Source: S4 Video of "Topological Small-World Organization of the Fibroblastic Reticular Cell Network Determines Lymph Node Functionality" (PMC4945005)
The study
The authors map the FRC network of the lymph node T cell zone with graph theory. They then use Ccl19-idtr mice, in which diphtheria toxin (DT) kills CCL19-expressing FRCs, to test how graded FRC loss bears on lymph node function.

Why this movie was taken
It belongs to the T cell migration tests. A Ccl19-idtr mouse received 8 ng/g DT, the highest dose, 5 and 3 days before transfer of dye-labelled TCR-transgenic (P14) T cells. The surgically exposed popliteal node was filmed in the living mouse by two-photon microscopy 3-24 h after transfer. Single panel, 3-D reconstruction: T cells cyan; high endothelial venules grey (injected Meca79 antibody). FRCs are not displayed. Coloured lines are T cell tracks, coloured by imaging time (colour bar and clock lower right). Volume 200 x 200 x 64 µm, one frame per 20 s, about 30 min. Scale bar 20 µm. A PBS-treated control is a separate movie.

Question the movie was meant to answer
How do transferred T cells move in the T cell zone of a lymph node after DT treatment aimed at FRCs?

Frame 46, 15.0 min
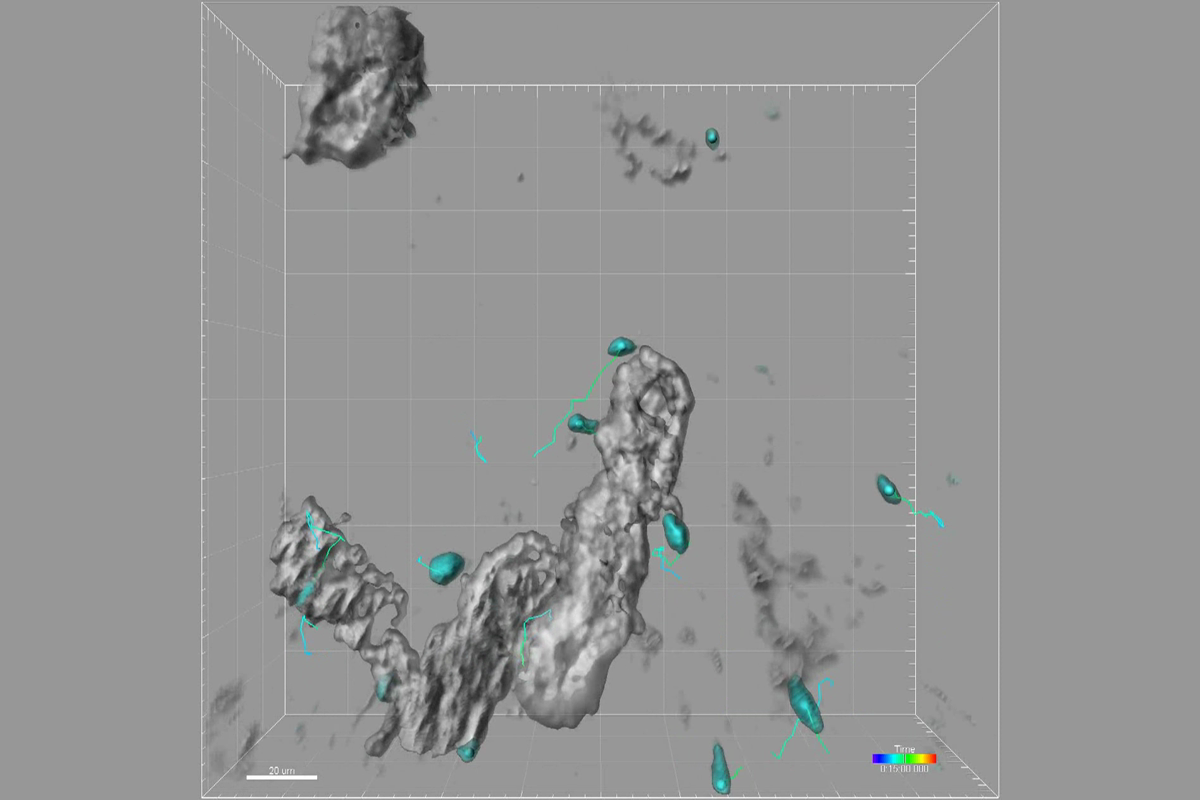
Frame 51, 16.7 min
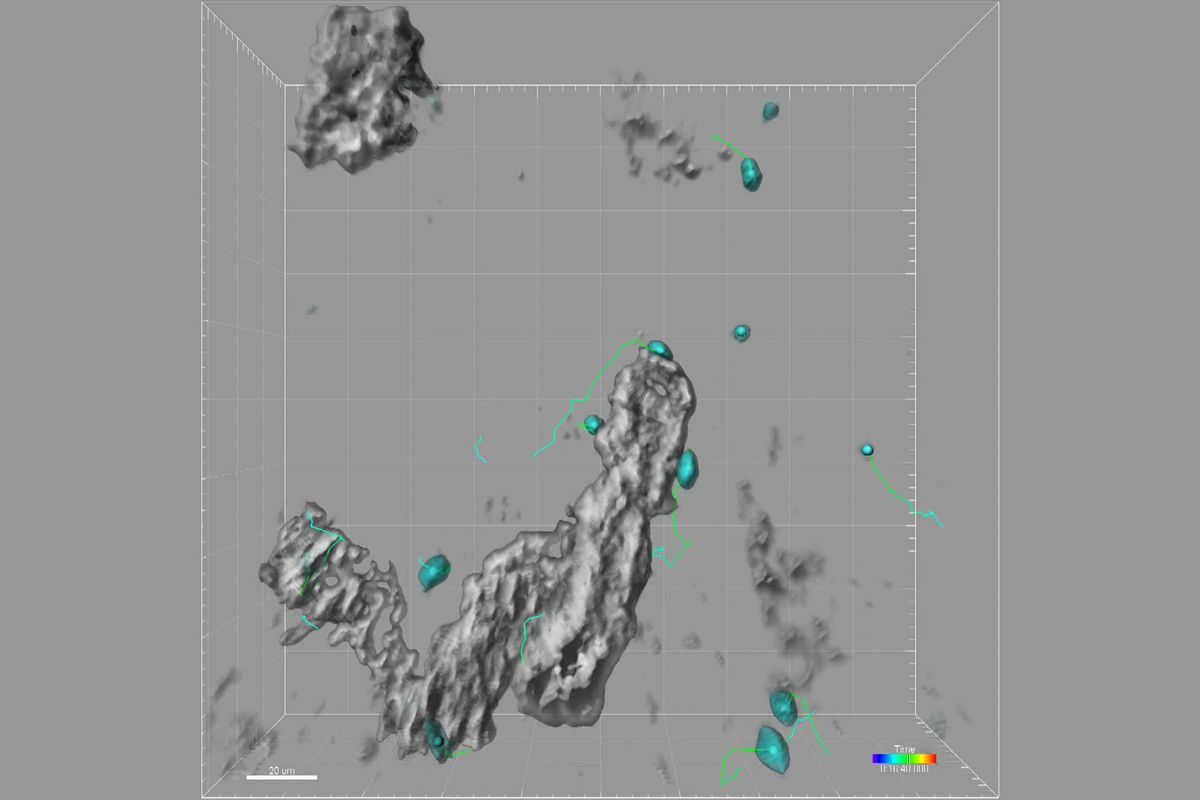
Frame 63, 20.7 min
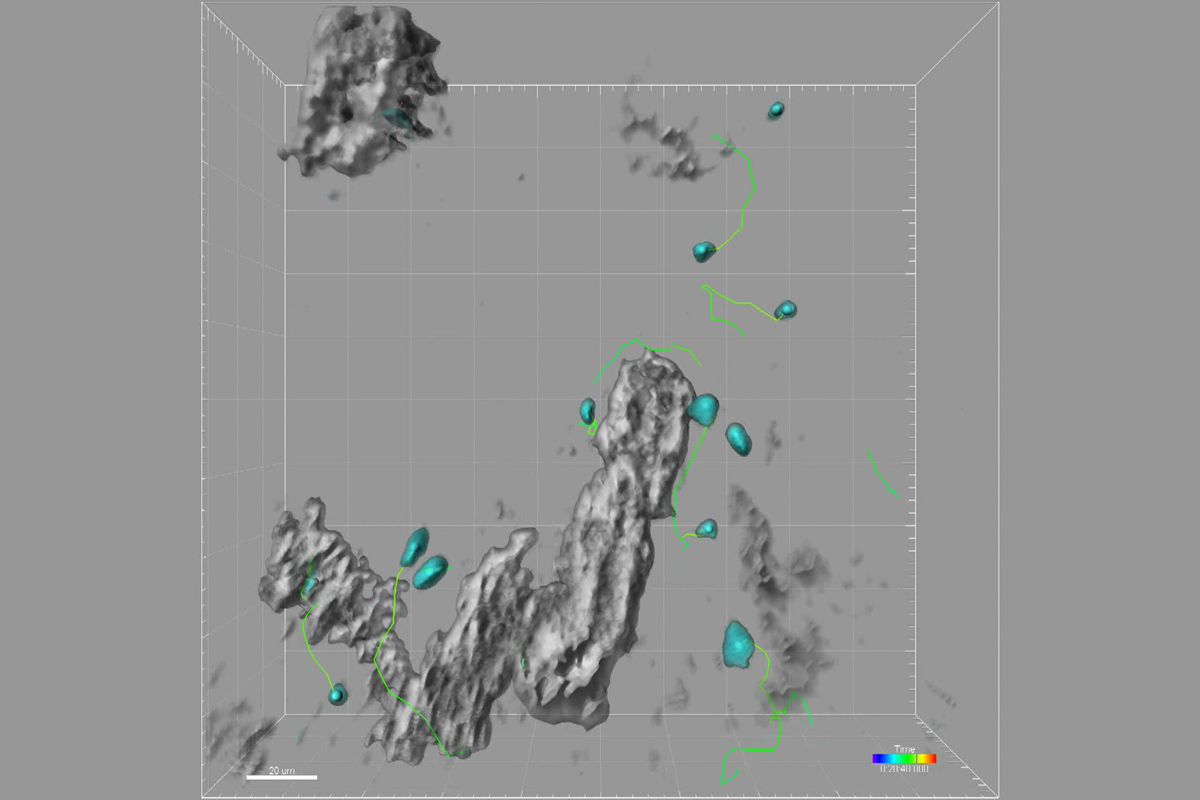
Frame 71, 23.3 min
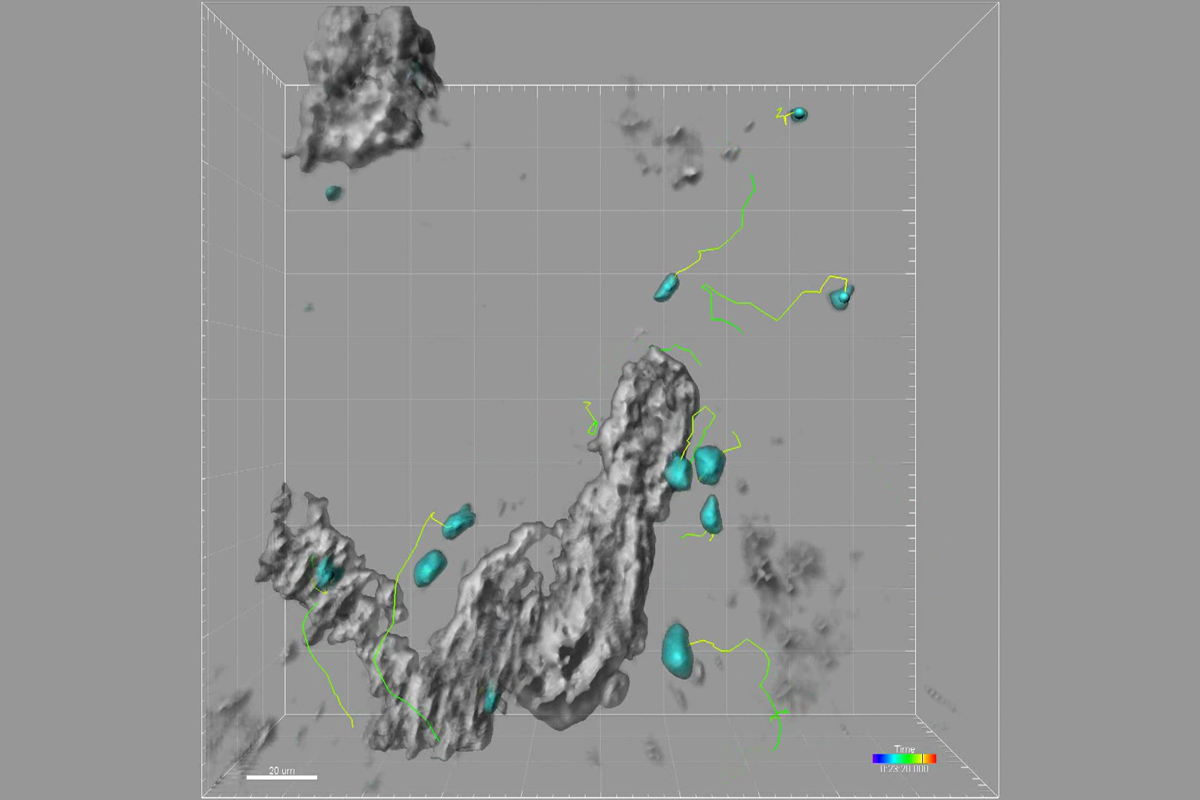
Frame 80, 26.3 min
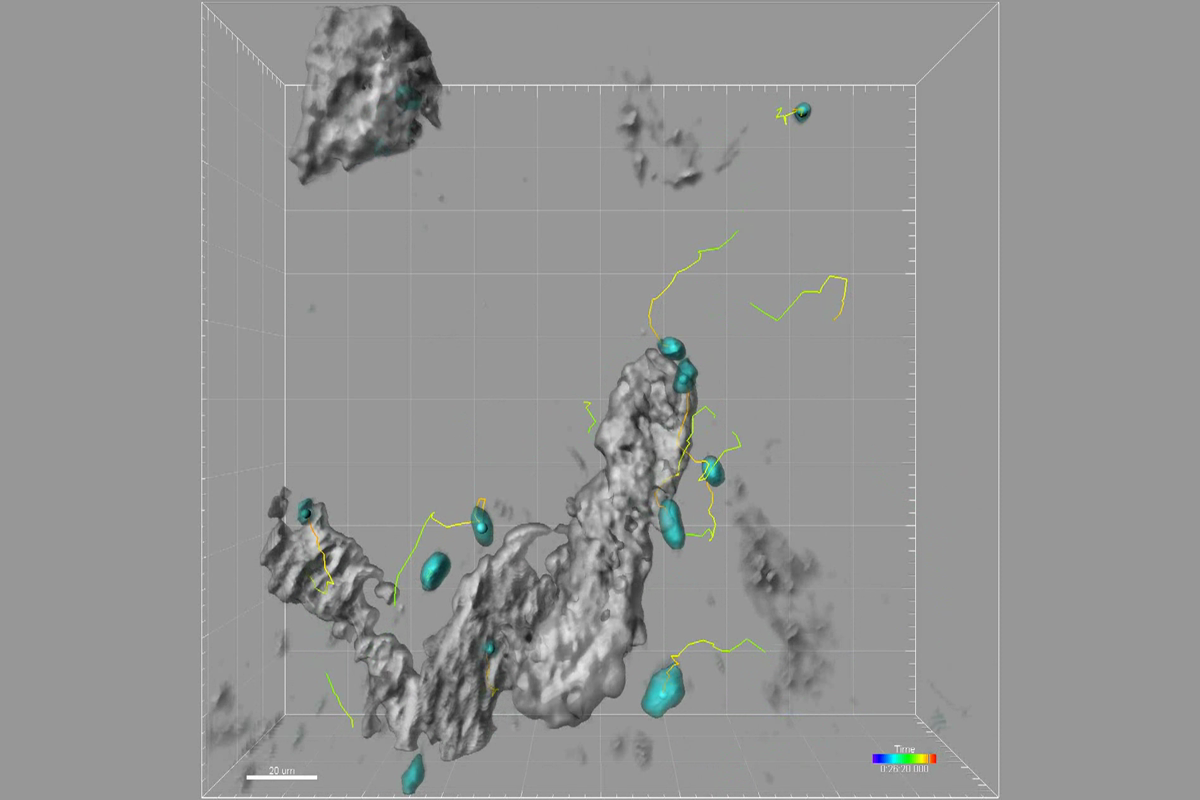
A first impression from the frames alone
T cells accumulate on one face of the central HEV over time. Seen: at the start one small cell lies near this face. By about 23-30 min three to five of the visible cells lie along its right wall and tip, arriving from above, from the parenchyma to the right and along the wall. The opposite face of the upper HEV carries only one small cell, which is gone by about 22.7 min. Inference: this face may keep a strip of perivascular stroma or chemokine that collects cells in a damaged zone, or it may be a site of entry or re-entry. The notes cover the gathering and dispersal of three cells, but not the longer one-sided build-up.

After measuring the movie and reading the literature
T cells gather on one vessel face
In one film of a lymph node treated to remove its scaffold cells, about four T cells gathered along one side and the tip of one entry vessel; only one of the four was seen coming from distant tissue, and the cause is untested.

Two tests this finding needs cannot be run: true distance to the vessel wall, because the file is one fixed projection, and repetition, because there is no second toxin film.

High endothelial venules are where lymphocytes enter a lymph node, and their outer wall is a place cells normally crawl along and leave. Here, after the highest toxin dose, only about ten labelled T cells are visible at a time.

The build-up is there. Within about 11 µm of the upper central venule, the right wall and tip held 0.5 cells per frame in the first 5 min, 1.4 at 14-20 min and 3.4 in the last 3 min, while the total did not rise. The one-sidedness is later than first described: at 14-20 min the left wall held as many. It comes only after 20 min.

It is small. For this face, chosen by eye, block-shifted trajectories give p of about 0.005, and the result survives other band widths and loss of any one track. Allowing for a search over all rims gives p of 0.03-0.04, and the peak occupancy alone is not unusual. It rests on four cells at one vessel. One of the four is followed from about 55 µm away to the tip; the other three are first seen within about 12 µm of the wall. For those three, exit from the vessel, entry into the imaged depth and a short approach look alike. The display does change, since the right-hand vessel loses its surface. Yet new tracks do not surge in the band. Movement at the wall is only weakly parallel to it.

The control film shows no rim segment changing beyond chance (p = 0.63), but with ten times the cells this is a weak negative.

The source paper does not report this. It excluded HEV-attached T cells and says podoplanin around HEVs was partly maintained; S1 Fig shows remaining podoplanin patches, while the FRC network is gone at this dose. Remaining stroma is therefore possible, but a fixed sticky strip does not predict a face that is empty early and matched by the other midway.

Crawling outside the endothelium, 20-min dwell and shared sites are known in healthy nodes (PMC9715433), and FRC loss is known to hold T cells in HEV lumens (PMC9754003). What is left as new is one uneven gathering after ablation, with one cell seen coming from tissue. Its cause is untested, and chance visits of a few cells explain it best.

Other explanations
1. Surviving stroma or chemokine on this face, about 15%. For: PDPN around HEVs partly maintained at 8 ng/g; isolated PDPN patches at day 0 in S1B Fig. Against: FRCs are not displayed; the face was empty in frames 10-23 and equalled the left face in frames 43-60, which a fixed sticky strip does not predict.
2. Exit site releasing cells from the HEV, about 10%. For: 3 of 4 cells (A, B, C) are first seen within about 12 µm of the wall. Against: D comes from outside; no cell is seen crossing the wall; cells appear as dots elsewhere too.
3. Depth shift or display change as the full explanation, about 15%. For: 3 of 4 cells first appear near the wall; the field shifts 12-30 px; the right HEV loses its surface by frame 43 (bright fraction 0.08 to 0.004); central HEV width at one level goes from 90 to 101-111 px. Against: total visible cells do not rise, D is followed in, and births in the band do not surge.
4. Overlap in projection without contact: cannot be excluded and is compatible with each of the above.
5. Re-entry into the vessel: 0 of 4 cells seen to cross the wall; not supported, not excluded.

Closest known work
Nearest: PMC9715433 (opened in passages). Same: intravital popliteal node, T cells crawling outside HEV endothelium, dwell about 20 min, shared sites (mean 2.8 T cells per trans-FRC hot spot in 3 h). Differs: intact stroma, cells followed from blood to tissue. Left as new: a one-sided gathering at a vessel after FRC ablation, with 1 cell approaching from tissue.
PMC9754003 (opened in passages): CCL19/DTR plus DT, transplant setting; impaired extravasation, T cells sequestered in HEV lumens. Same: FRC loss alters T cells at HEVs. Differs: luminal cells, no outer-face build-up in the passages read.
PMC8487881 (review, opened in passages): exit ramps and HEV pockets with transient accumulation. Same: local gathering; differs: within the wall during entry.
PMC7237890 (abstract only): spleen T cells latch onto perivascular stroma; different organ, stroma intact.

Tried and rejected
Spliced or repeated frames: none, frame differences steady. More cells in view overall: rejected, total steady. In-plane drift: followed by the mask. Dependence on band width or a single track: rejected. My first claim that two cells clearly arrive from the tissue: withdrawn, as B is first seen only about 9 µm from the wall. Strong contour-following: not supported, 0.50 against 0.64. Unusually high occupancy: not shown, p = 0.10-0.14. Left face near empty throughout: rejected, equal in frames 43-60. Control: no comparable change, low power.

